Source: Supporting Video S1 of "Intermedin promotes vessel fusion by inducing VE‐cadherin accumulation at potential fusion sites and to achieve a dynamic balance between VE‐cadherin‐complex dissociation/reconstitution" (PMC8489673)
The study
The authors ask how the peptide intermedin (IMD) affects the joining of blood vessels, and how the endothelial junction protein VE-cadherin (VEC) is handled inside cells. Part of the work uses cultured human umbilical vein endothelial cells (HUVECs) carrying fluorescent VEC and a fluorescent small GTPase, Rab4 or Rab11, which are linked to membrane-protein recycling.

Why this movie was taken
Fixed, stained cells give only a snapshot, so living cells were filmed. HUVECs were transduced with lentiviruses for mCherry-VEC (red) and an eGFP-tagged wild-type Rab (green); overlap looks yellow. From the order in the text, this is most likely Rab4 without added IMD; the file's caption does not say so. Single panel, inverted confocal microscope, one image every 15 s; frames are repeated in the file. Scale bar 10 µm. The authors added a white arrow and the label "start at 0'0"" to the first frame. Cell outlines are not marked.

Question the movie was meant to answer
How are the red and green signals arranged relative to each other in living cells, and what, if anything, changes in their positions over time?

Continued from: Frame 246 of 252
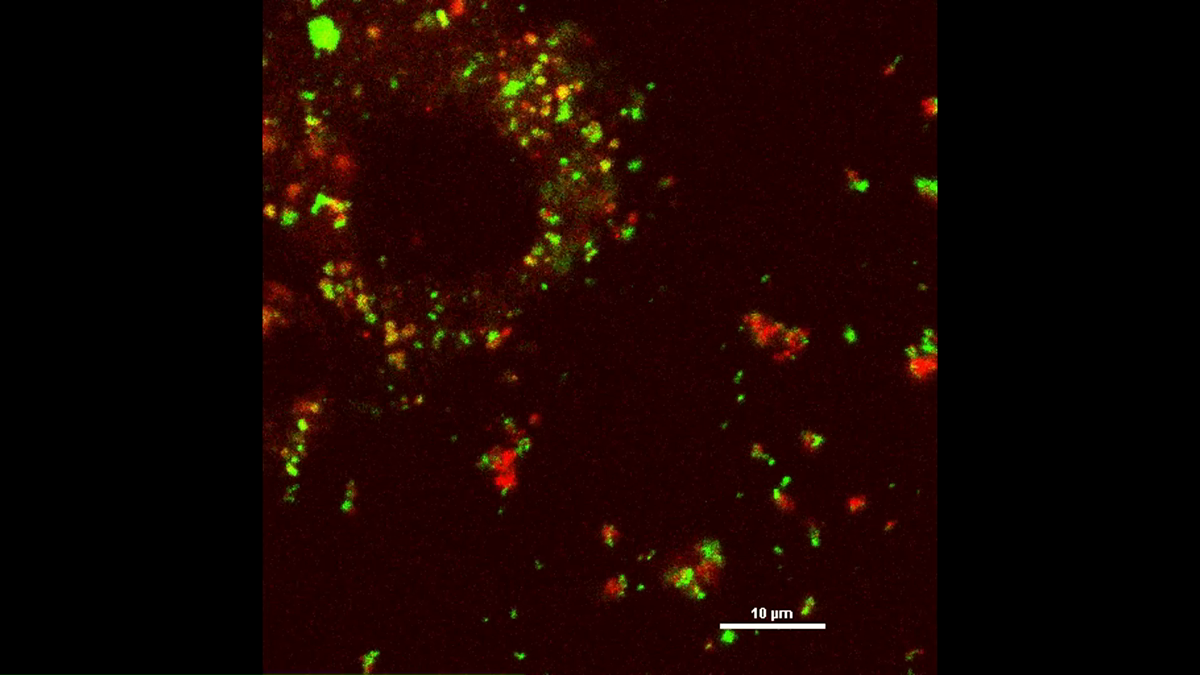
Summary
Endothelial cells adjust VE-cadherin (VEC) at junctions partly by taking it up and sorting it through Rab-organised endosomes. Here VEC and the Rab, probably Rab4, occupy endosome-like bodies crowded around a presumed nucleus and scattered beyond it. Most bodies only jostle, typically 0.1 µm between images and 0.2–0.4 µm net over the movie, and the large mixed clusters keep their arrangement from frame 1 to 246.

One VEC-bearing endosome, with Rab beside it for much of the movie, travels outward. It moves about 3.3 µm net by frame 65, about 14 µm more by 166, about 6 µm more by 217 and over 5 µm more by 246, roughly 27 µm in all. The file holds 33 distinct images, so this takes about 8 minutes and averages near 0.06 µm/s. Larger steps of 0.1–0.2 µm/s are interspersed with stalls and reversals. The sustained outward bias is far more than undirected wandering would give, and it fits intermittent motor transport, probably on microtubules. However, successive steps show no memory of heading, so a steady drift with random jitter, as of a loose body carried by flow, fits too. Its brightness changes mostly suggest focus shifts. Its cargo's fate is unseen.

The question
The movie answers this partly. VEC and Rab overlap in many bodies near the nucleus, where the two signals rise and fall together, but peripheral bodies mostly hold them as adjoining patches, with no such correlation (frames 22–246). Most positions change little. The clear exception is the arrowed endosome, whose VEC and Rab stay adjacent while moving together (frames 1–73, 159–195). Rab becomes very weak relative to VEC near frames 101 and 138–152, and both nearly vanish near frames 130, 210 and 224, but Rab reappears beside VEC each time (frames 109, 159, 217, 231–246). The field edge makes the last of these less complete. Shared travel is therefore well supported for one endosome. Recycling is not shown, because neither a junction nor VEC delivery is visible. The Rab's identity and any IMD effect cannot be judged here.

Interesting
Only one conspicuous VEC–Rab body makes long runs. Others may be tethered, lack active motors, or be degradative or overexpression-induced bodies. In HeLa cells dynein–dynactin runs at about 1.2 µm/s for about 2.7 µm (PMC13016606), so if motors of similar speed act here, a 2–3 µm step could be a run of a few seconds hidden within one 15 s interval. I am confident of the difference in movement, not its cause. Faster volumetric imaging with membrane, microtubule and lysosome markers, plus nocodazole, would separate motor runs from drift.

Rab changes sides around VEC (frames 166–188). One two-domain endosome may rotate, or two tethered vesicles may roll; I favour coupling but cannot separate these. Simultaneous two-channel, super-resolution imaging in three dimensions could distinguish them, and correlative electron microscopy would show whether the membrane is continuous.

A Rab-rich body about 3 µm across persists near the perinuclear crowd throughout; its Rab signal is close to saturation, so any VEC in it is hard to judge. It could be an enlarged endosome, a packed vesicle cluster or an expression artefact. Its persistence is clear; its nature is a guess. Endogenous Rab tagging, photobleaching recovery and electron microscopy would help.

